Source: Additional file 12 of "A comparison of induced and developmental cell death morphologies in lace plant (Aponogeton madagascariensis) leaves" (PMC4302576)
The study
Lace plant leaves form holes by developmental programmed cell death. The authors apply heat, salt, acid or base to leaf cells that would not normally die during hole formation (NPCD cells), film them live, and compare what they see with the developmental process.

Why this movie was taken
It is the stronger of two base treatments, 1 M NaOH. A piece of window stage leaf, about 5 mm2, from an aquarium-grown plant was mounted under a cover slip sealed on two opposite sides, and the solution was added with the slide on the microscope. Epidermal cells are viewed with DIC optics in a single panel. No stain is mentioned: pink is natural anthocyanin in vacuoles of the underlying mesophyll, and green is chlorophyll in chloroplasts. Playback is about 2.5 times real speed in a video standardised to 1 min. No clock or scale bar is visible in the two frames seen; the exact moment of NaOH addition is not given.

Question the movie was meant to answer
How do colour, nucleus, chloroplasts, vacuole, vesicles and plasma membrane behave over time in 1 M NaOH?

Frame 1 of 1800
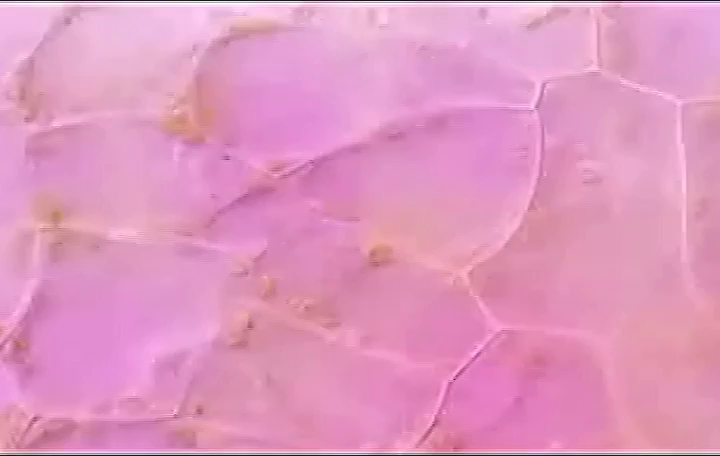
The lace plant leaf blade is seen here through its epidermis: large polygonal cells tightly joined at their walls, each normally filled by a central vacuole that presses a thin film of cytoplasm, with its nucleus and chloroplasts, against the wall. Mesophyll vacuoles below hold anthocyanin, which stays in its acidic, coloured form because tonoplast proton pumps keep the sap well below cytosolic pH. The pigment is therefore a built-in pH indicator and, less directly, a test of membrane integrity.

These are NPCD cells, which would normally survive hole formation. The experiment asks how they die when 1 M NaOH overwhelms their pH control, and whether that resembles the developmental programme. Hydroxide at this strength should also saponify membrane lipids and denature proteins, so death may be too fast for an orderly programme.

For now the tissue looks largely intact. Anthocyanin still colours the field, so the mesophyll sap is probably still acidic, and the walls meet in continuous junctions. Small groups of chloroplasts lie along walls and at cell corners, as expected if vacuoles fill the cells. I see no clear plasma membrane retraction; the curved border inside one cell could be a cytoplasmic fold or an underlying mesophyll wall. No nucleus is resolved with confidence, and one frame cannot show streaming or whether base has already arrived.

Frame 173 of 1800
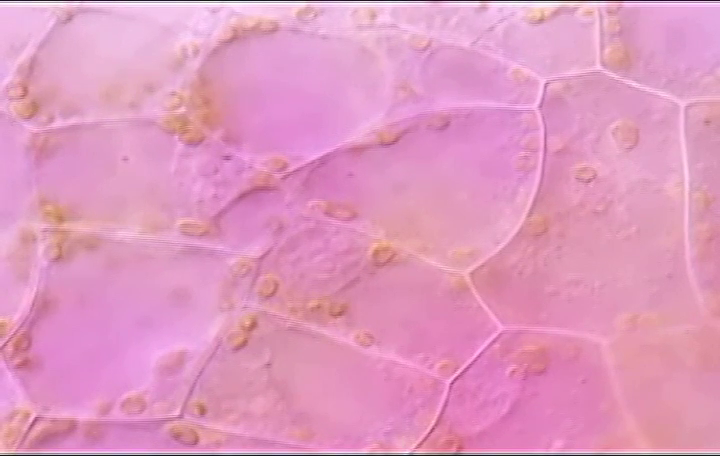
The epidermal and mesophyll cells are holding steady, with no sign yet that hydroxide has breached them. Anthocyanin keeps its tint in the mesophyll vacuoles over these roughly 14 s of real time, so the tonoplasts are probably still confining acidic sap. The chloroplasts remain discrete ovals along the walls, and protoplasts show no new retraction. Their sharper outlines come from the video resolving after its opening frame, not from a cellular response.

Two large, finely textured ovals, one in a central cell and one in a cell below and beside it, are probably nuclei, several times the size of a chloroplast, and neither visibly shrinks. Small granules nearby probably lie in the thin cortical cytoplasm. The chloroplasts barely shift, so bulk streaming is slow or absent here, but without an earlier baseline I cannot blame the base.

The curved border noted before stays put with chloroplasts along it, favouring an underlying mesophyll cell over plasma membrane retraction.

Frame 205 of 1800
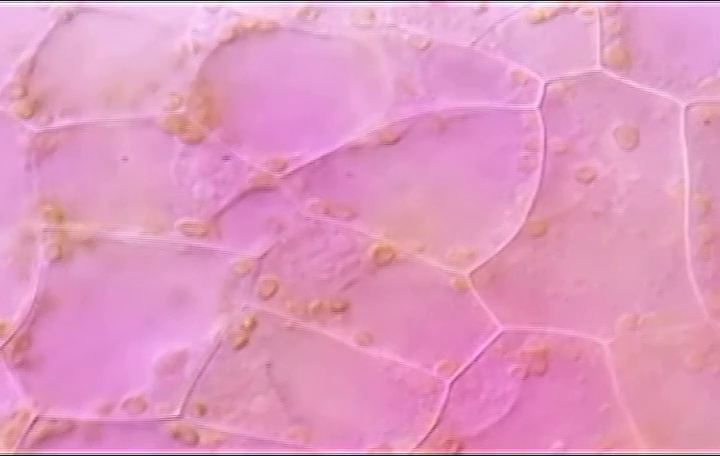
The cells still show no sign of base injury over these roughly 3 s of real time. Anthocyanin keeps the same tint from cell to cell, so the mesophyll tonoplasts are probably still holding acidic sap. A wave of hydroxide crossing the tissue should shift the pigment's colour, and none appears. The protoplasts stay against their walls, and the chloroplasts keep their size and places, with no swelling or streaming I can separate from a slight focus change that briefly blurs and sharpens them.

That focus change helps with the nuclei. The lower one now has a smooth, rounded border, as expected of an intact envelope, and the central one keeps its coarse texture, probably chromatin. A similar granular patch in a cell to their left may be a third nucleus or thick cytoplasm. The granules in the large neighbouring cell alter in visibility, but they could simply be leaving focus, so I cannot call this vesicle movement.

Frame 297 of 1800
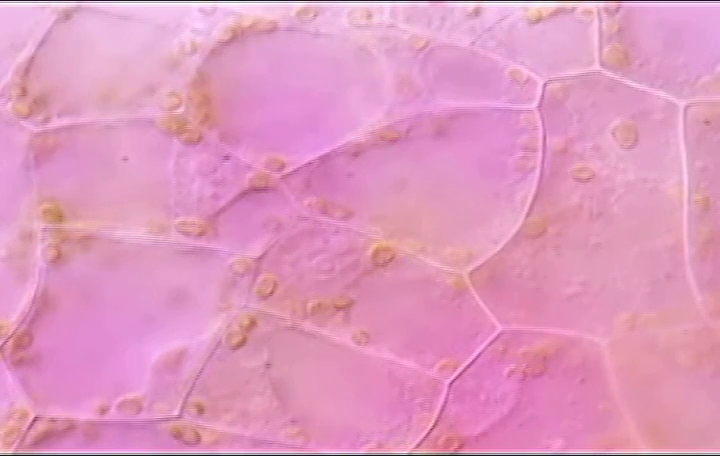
The cells are still holding their compartments over these roughly 8 s of real time. Anthocyanin keeps its tint, so the mesophyll tonoplasts are probably still confining acidic sap. The protoplasts remain against their walls and the chloroplasts keep their places with distinct edges. One chloroplast in the large cell beside the central group looks narrower, more likely tilted within the cytoplasm than shrunken, since its neighbours do not shrink.

The central nucleus now shows an oval inner outline in place of its coarse, streaky texture; this may be the nucleolus or just a different optical section. The lower nucleus loses its crisp border, but the tissue has again shifted slightly in focus, so I would not read this as envelope failure. Fine granules become clearer in the thin cytoplasm of several cells together, which refocusing alone could produce, so new vesicle formation is not shown. In the large cell, though, the granules also change their arrangement over several seconds while the wall beside them stays fixed, so some of these small organelles or vesicles are probably being carried by slow cytoplasmic motion.

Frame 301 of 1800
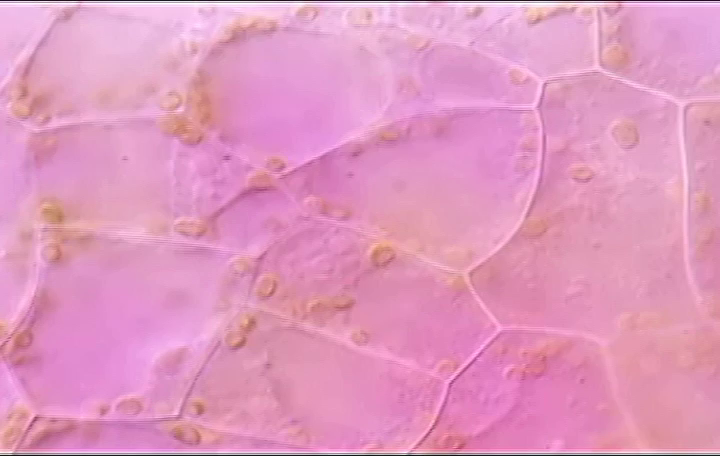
The cells did not visibly change over this roughly 0.3 s of real time. Anthocyanin keeps its tint, the protoplasts stay against their walls and the chloroplasts hold their places, so the tonoplasts and plasma membranes are probably still intact. The interval is also too short to show slow streaming or the gradual spread of base through the tissue.

The central nucleus loses the oval inner outline seen in the last note and looks coarsely textured again. A nucleolus or chromatin would be unlikely to reorganise and revert this fast, and the whole picture changes slightly in one step without anything moving, as video compression would do. The loss of the outline therefore says nothing for or against a nucleolus. The granular patch in the cell to its left also looks more mottled, but without a clear envelope I still cannot tell a third nucleus from thick cytoplasm, and its change is not evidence of vesicle formation.

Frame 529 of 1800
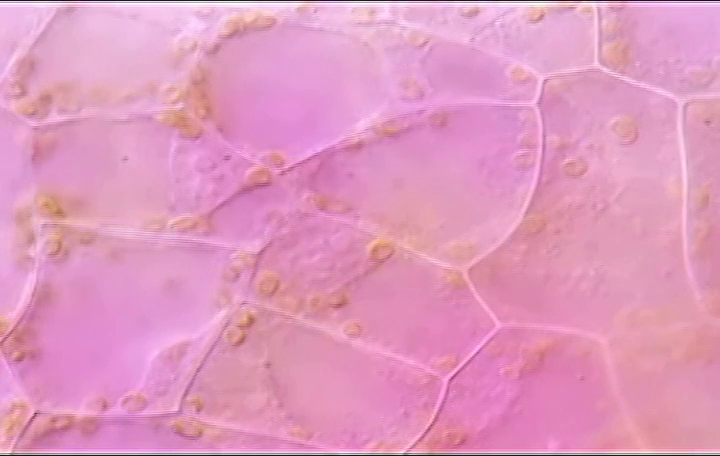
The cells are still keeping their compartments intact over these roughly 19 s of real time, and their cytoplasm is moving slowly. In the large cell beside the central group, a fine granule drifts more than half a chloroplast's length in about 8 s and other granules rearrange, while the wall beside them stays fixed. A chloroplast there and one in the cell holding the central nucleus creep a fraction of their own length, while a neighbouring chloroplast stays put. Such uneven movement suggests slow, local, probably actin-based streaming in living cells, though a passive nudge from fluid flow is possible. Other chloroplasts sharpen along the walls as focus shifts, so they need not have arrived there.

Anthocyanin shows no lasting colour change, so base has probably not yet flooded the mesophyll sap. In the lower-left cell, the border of a granular cytoplasmic pocket can be traced further up the wall; refocusing may explain this, and I see no plasma membrane retraction. The central nucleus neither shrinks nor moves.

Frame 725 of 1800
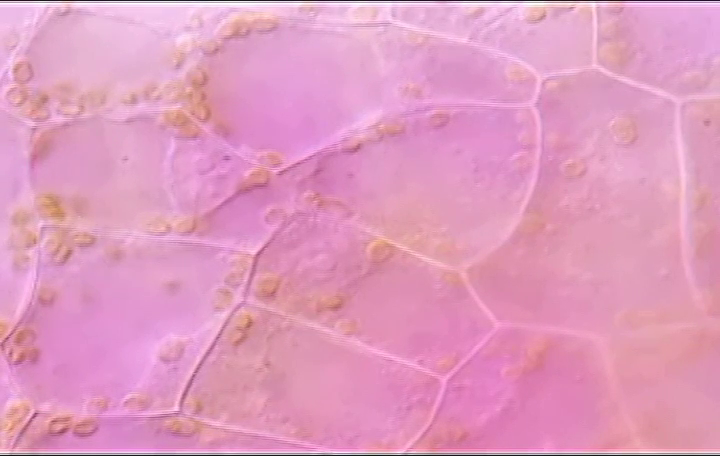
The cells are still holding their compartments over these roughly 16 s of real time. Anthocyanin keeps its hue. It looks slightly weaker under the upper central cell, but the rounded mesophyll outline there blurs as the epidermal walls sharpen, so a changing focal plane explains this better than pigment leaking or turning alkaline. The mesophyll tonoplasts are therefore probably still sealed.

Many chloroplasts become distinct along the walls and corners of the left-hand cells. They sharpen together where faint bodies already lay, so they have not migrated or multiplied, and their rounded outlines are not evidence of swelling. A few near the central nucleus shift only slightly, so brisk streaming is not shown.

The central nucleus looks smoother, with a faint inner outline again, but does not measurably shrink. The granular pocket's border in the lower-left cell fades while a rounded body emerges within it, which supports refocusing as the reason that border seemed to extend earlier. No protoplast pulls away from its wall.

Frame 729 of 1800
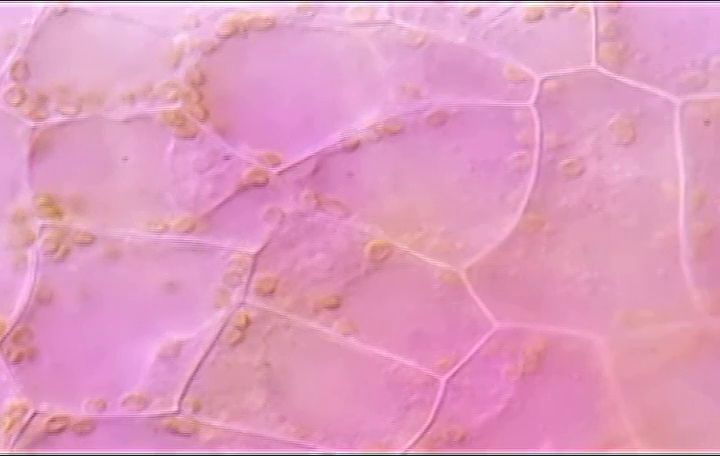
The cells did not visibly respond over this roughly 0.3 s of real time. Anthocyanin keeps its tint from cell to cell, the protoplasts stay against their walls and the chloroplasts hold their size and their places relative to one another, so the tonoplasts and plasma membranes are probably still intact. The whole tissue nudges slightly sideways as its focus shifts, which moves the chloroplasts and walls together; that is displacement of the leaf piece, not streaming.

The rounded body in the lower-left cell's cytoplasmic pocket loses its crisp edge while the pocket itself keeps its shape, and the central nucleus loses its faint inner outline. Nearby walls and chloroplasts soften at the same moment, so neither change is evidence of a vesicle dissolving or a nucleus breaking down. The body could be a chloroplast or a small nucleus lying just out of focus, but its identity remains open.

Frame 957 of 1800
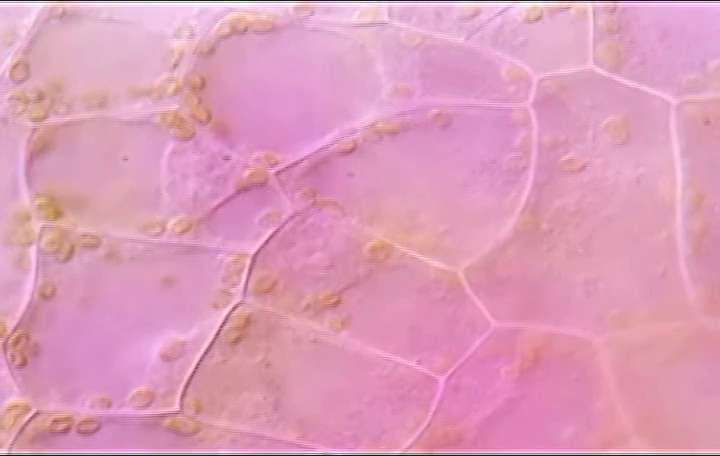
The cells are still holding their compartments over these roughly 19 s of real time, and slow cytoplasmic motion continues. Two chloroplasts along the lower-left cell's lower wall creep gradually, by about a quarter of their length, while the nearby wall corners stay put. In the large cell beside the central group, fine granules keep rearranging beside an unmoving wall. This uneven movement suggests weak streaming in living cytoplasm, although small displacements at different depths could partly reflect refocusing.

In the lower-left cell's cytoplasmic pocket, the rounded body sharpens into a tinted oval resembling its neighbours, so it is probably a chloroplast rather than a nucleus or vesicle. The granular patch left of the central nucleus gains a curved edge, but nearby walls sharpen too; thick cytoplasm or a nucleus remains possible.

Anthocyanin loses a little of its acidic tint, and unevenly: by about a tenth in the lower-left vacuole, by about half that toward the middle and hardly at all in the farthest cells. That gradient is probably the first trace of base arriving from that side, although the tonoplasts still hold most of the sap's acidity. No protoplast retracts, and the central nucleus does not clearly shrink.

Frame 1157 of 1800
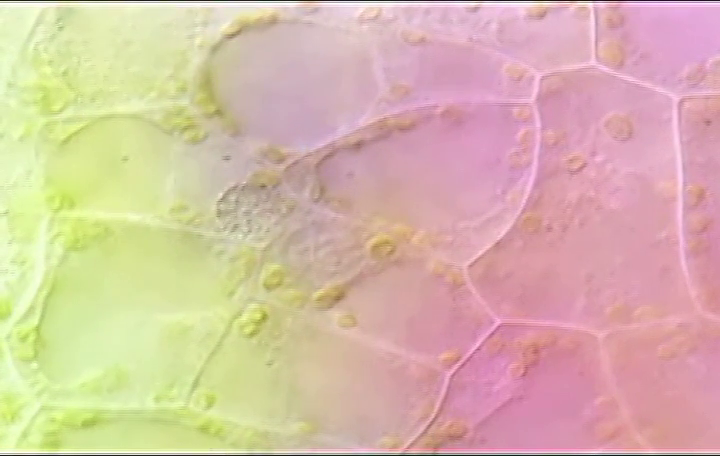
Hydroxide has reached these cells and is overwhelming their pH control as a front, entering from the left-hand cells and moving toward the central nucleus. Over about 17 s, anthocyanin in the lower-left area passes from its acidic pink through bluish forms to green, then yellow, while cells on the far side keep the acidic tint. This ordered shift shows vacuolar sap turning alkaline, not simply losing pigment; the final yellowing probably includes pigment breakdown.

The large mottled body left of the central nucleus, probably that cell's nucleus, goes first: its texture vanishes within about 0.5 s while the pigment there is only partly converted and nearby chloroplasts stay sharp. About 2 s later the left-hand cells turn granular almost together. In the lower-left cell the granules fill the vacuole but spare the cytoplasmic pocket, then clear about 2 s after they began, so they form in the sap; coagulating protein could explain this. A similar granular mass now appears beside the central nucleus. Clearing leaves a smooth inner border off the wall with chloroplasts outside it, as expected of a tonoplast. Chloroplasts there smear and merge as granulation begins, probably injured; earlier blurring came from an abrupt refocus. The speed favours direct chemical damage over an orderly death programme.

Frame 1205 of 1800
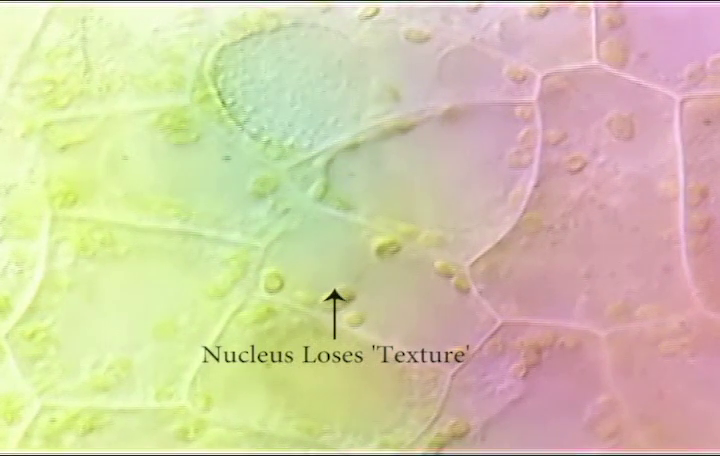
Hydroxide has now reached the central nucleus, whose chromatin loses its visible structure, as the movie's own label points out. The nucleus keeps its coarse texture for about the first 2 s of this 4 s interval, with a rounded inner body that is probably its nucleolus. Both turn smooth within roughly 0.7 s as the surroundings go blue-green, as the probable nucleus to the left did earlier. The outline lingers briefly, then fades. Nearby chloroplasts stay distinct, so defocus is unlikely. Strong base probably strips histones from DNA and denatures both, erasing the refractive differences DIC detects. The nucleus dissolves optically without first shrinking, which points to chemical lysis rather than ordered condensation.

The granular mass beside it clears within 0.7 s, leaving a smooth outline that soon fades. Cell contents below turn granular and clear over about 3 s, while the rounded mesophyll cell above beads along its front-facing margin, then granulates across most of its area. This repeated sequence suggests material that comes out of solution or aggregates as pH climbs, then dissolves. Cells farthest from the front keep acidic anthocyanin, and walls persist throughout.

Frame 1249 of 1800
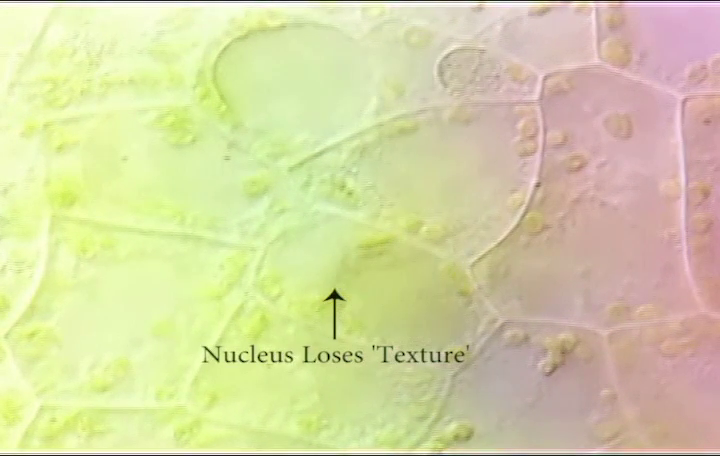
Hydroxide keeps breaching cell compartments one after another, and another nucleus dissolves. In the cell below and beside the central one, the nucleus loses its coarse texture within about 1 s. It does so while the surrounding pigment is only about two thirds converted and the chloroplasts against it stay sharp, so this is not defocus. Those chloroplasts then draw into a tighter clump, probably as the cytoplasm collapses.

Over about 4 s, the rounded mesophyll cell stays granular for just over 1 s, then turns smooth within about 0.6 s as its anthocyanin shifts to the strongly alkaline, yellowing form; its border persists. A compartment just beyond the dissolved central nucleus then granulates all at once and clears in under 2 s. A smaller rounded cell farther ahead of the front granulates next, and the first granules appear at the near corner of the compartment above. Most granular patches stop at a compartment boundary, so a pH threshold or tonoplast failure probably triggers them, with protein or other solutes precipitating and then dissolving as pH rises further.

Chloroplasts near the central nucleus blur and lose their edges while walls stay sharp, suggesting envelope and thylakoid damage. Cells farthest away remain acidic.

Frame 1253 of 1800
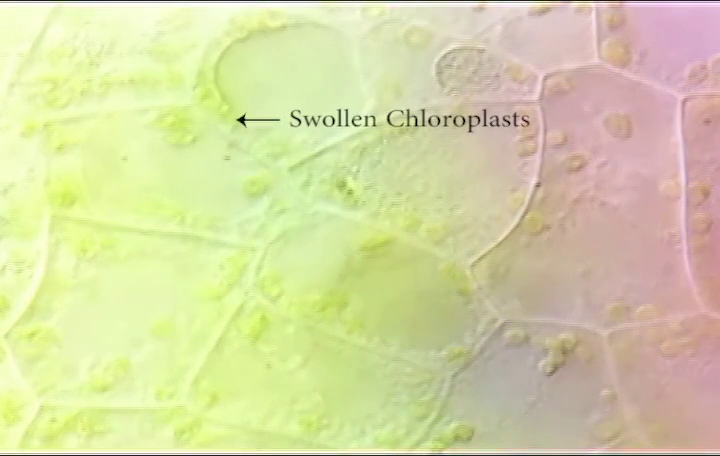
The large compartment just above the dissolved nucleus's cell now granulates, the next to fail as the front advances. Within about 0.3 s, fine granules spread from its front-facing side across much of its formerly smooth interior, fading toward the far curved wall. The sap there still grades from alkaline to partly acidic tint, so granulation seems to begin before the pigment fully converts. That fits protein or other solutes precipitating, or membrane vesiculating, as pH first rises. The smaller rounded cell ahead stays granular, while the large rounded mesophyll cell behind stays clear, matching the earlier sequence.

The movie's label now points out swollen chloroplasts along that cleared cell's margin. They look soft-edged and crowded, but do not measurably enlarge in so short an interval, so any swelling came earlier. Alkali probably makes their envelopes leaky, letting water and ions into the stroma; blurring from envelope breakdown could also exaggerate their size.

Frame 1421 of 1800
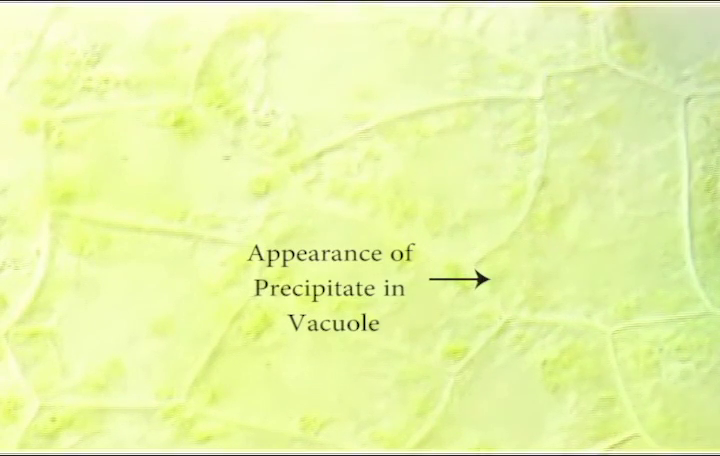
The front sweeps through the remaining cells in about 14 s, turning nearly all the acidic anthocyanin alkaline; only the farthest corner keeps an intermediate tint. The compartment above the dissolved central nucleus fills with granules and clears within about 2 s. The cell below the wall junction granulates meanwhile, then the large neighbouring cell, then cells at the edge and corner, each patch clearing within a few seconds. The movie's label calls this material vacuolar precipitate, and its placement agrees: below the junction it forms only beyond the cytoplasm where the dissolved nucleus lay. That favours solutes or protein coming out of the sap over vesiculating membrane.

In the large neighbouring cell, precipitate starts at the corner facing the front and clears within about 2 s, leaving a smooth, rounded compartment whose border draws inward and then fades. Smaller rounded compartments within the same walls granulate separately over the next second or so, so its vacuole may be divided by cytoplasm, although underlying mesophyll cells remain possible. The borders are probably tonoplasts collapsing as alkali destroys them.

Below the junction, a cluster of discrete chloroplasts becomes a broader, mottled mass within about 1 s as the pigment there turns blue-green, now better evidence of swelling and envelope failure. The walls persist, though some lose contrast.

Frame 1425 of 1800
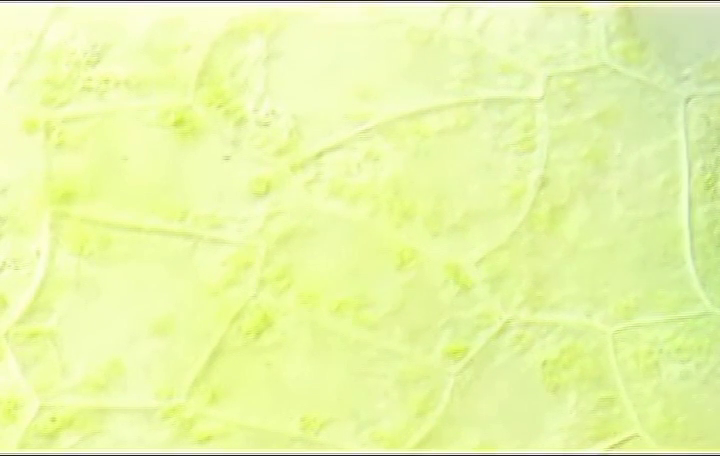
The cells did not visibly change over this roughly 0.3 s of real time; the main difference is that the movie's label has gone, uncovering cells that hydroxide had already damaged. A wall that the label partly hid is continuous, and the chloroplasts around it are soft-edged and loosely clumped but still pigmented. Chlorophyll, or its alkaline derivatives, has therefore probably stayed with the thylakoid remnants even where envelopes may have failed. These bodies were uncovered, so they did not move there or form in this interval.

The large neighbouring cell the label pointed to stays largely clear of precipitate, so its vacuolar sap has not precipitated again after clearing. Only the farthest corner keeps the intermediate anthocyanin tint, and the cell at that edge still holds granular material, which may be precipitate yet to dissolve. The walls hold their positions, as expected if cellulose resists alkali far better than membranes do.

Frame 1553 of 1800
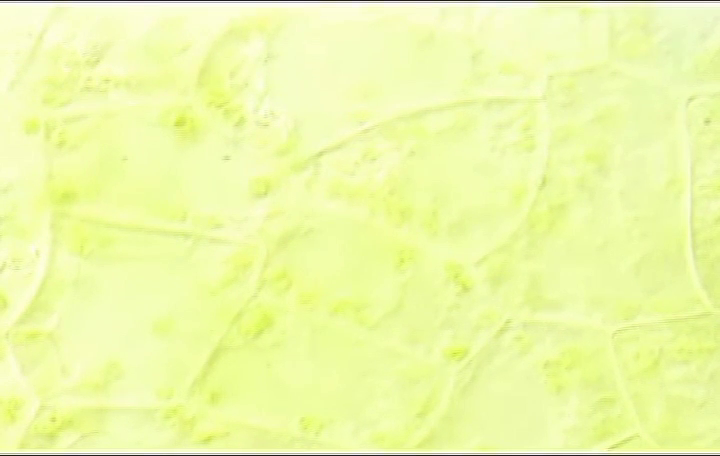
Hydroxide now finishes crossing the tissue, and the last cells lose their pH barrier. In about the first 5 s of this roughly 11 s interval, the far corner moves through the intermediate anthocyanin forms. It then turns gradually to the strongly alkaline form, leaving only a faint trace. At this pH the pigment probably opens to its chalcone form and begins to degrade.

In the cell at that edge, most of the fine granules fade over those same 5 s, which supports my reading of them as precipitate yet to dissolve. A few coarser bodies remain, perhaps chloroplast remnants.

Behind the front, the damaged chloroplasts keep their places and pigment, with no streaming, so destruction there has largely run its course. The walls still stand. Those meeting in the far corner grow faint, but as the pigment stops absorbing light more than a quarter of the field becomes overexposed, which flattens contrast, so this is not evidence that alkali is dissolving the walls.

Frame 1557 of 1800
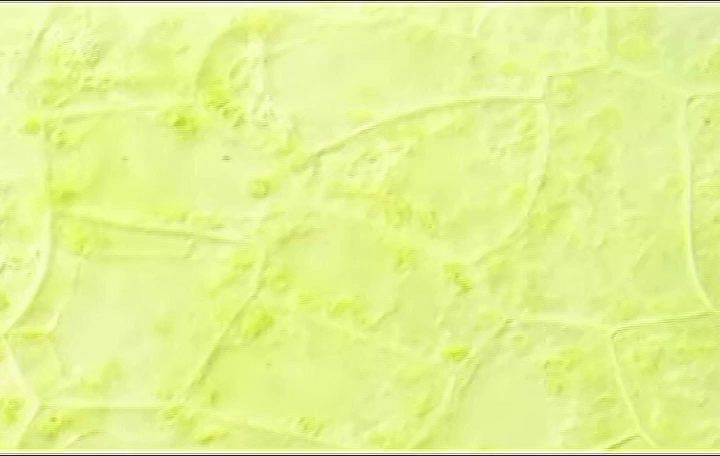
The cells did not visibly change over this roughly 0.3 s of real time. The whole field darkens in a single step, which is a camera exposure change rather than pigment returning or sap changing pH. Destruction has largely run its course here: the chloroplast remnants keep their places and pigment without streaming, no new precipitate forms, and the far corner keeps only its faint trace of intermediate anthocyanin.

The darker exposure shows that more structure survived the alkali than the washed-out view suggested. Walls near the far corner regain contrast in the same step without moving, so cellulose there still stands. Faint borders also stand out inside the left-hand cell, set in from its walls. They could be remnants of a collapsed tonoplast or protoplast, or the edges of underlying mesophyll cells, but they were already faintly visible and did not form now.

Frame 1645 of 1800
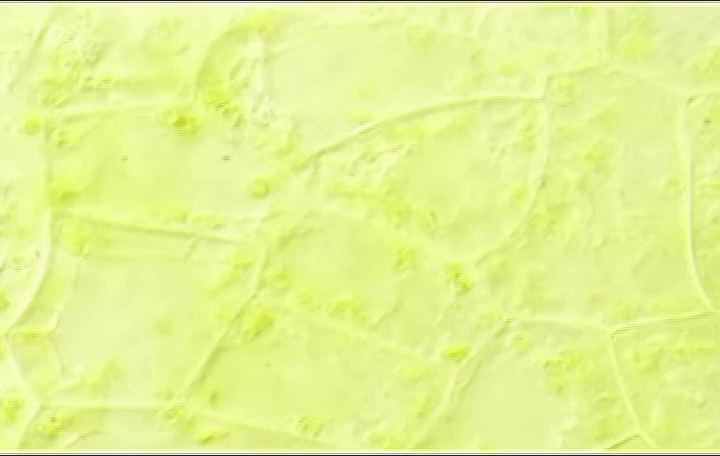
The last of the anthocyanin completes its alkaline conversion over these roughly 7 s of real time. The far corner's faint intermediate tint, already slight, fades gradually until that cell nearly matches the rest of the tissue, so no cell in view still seems to hold a pH difference. The fade is slow compared with the abrupt precipitation seen earlier, probably because pigment ring-opening and breakdown lag behind the pH rise.

Otherwise the tissue is static. The chloroplast remnants keep their clumped positions and green pigment, no precipitate re-forms, and the fine residue in the cytoplasm that rearranged in life now stays fixed. That is expected once membranes and motor proteins have been destroyed. The walls stay in place, and those meeting in the far corner remain distinct and continuous. A rounded, chloroplast-like body near the far wall looks slightly clearer, but it was already faintly present, so it is not new material.

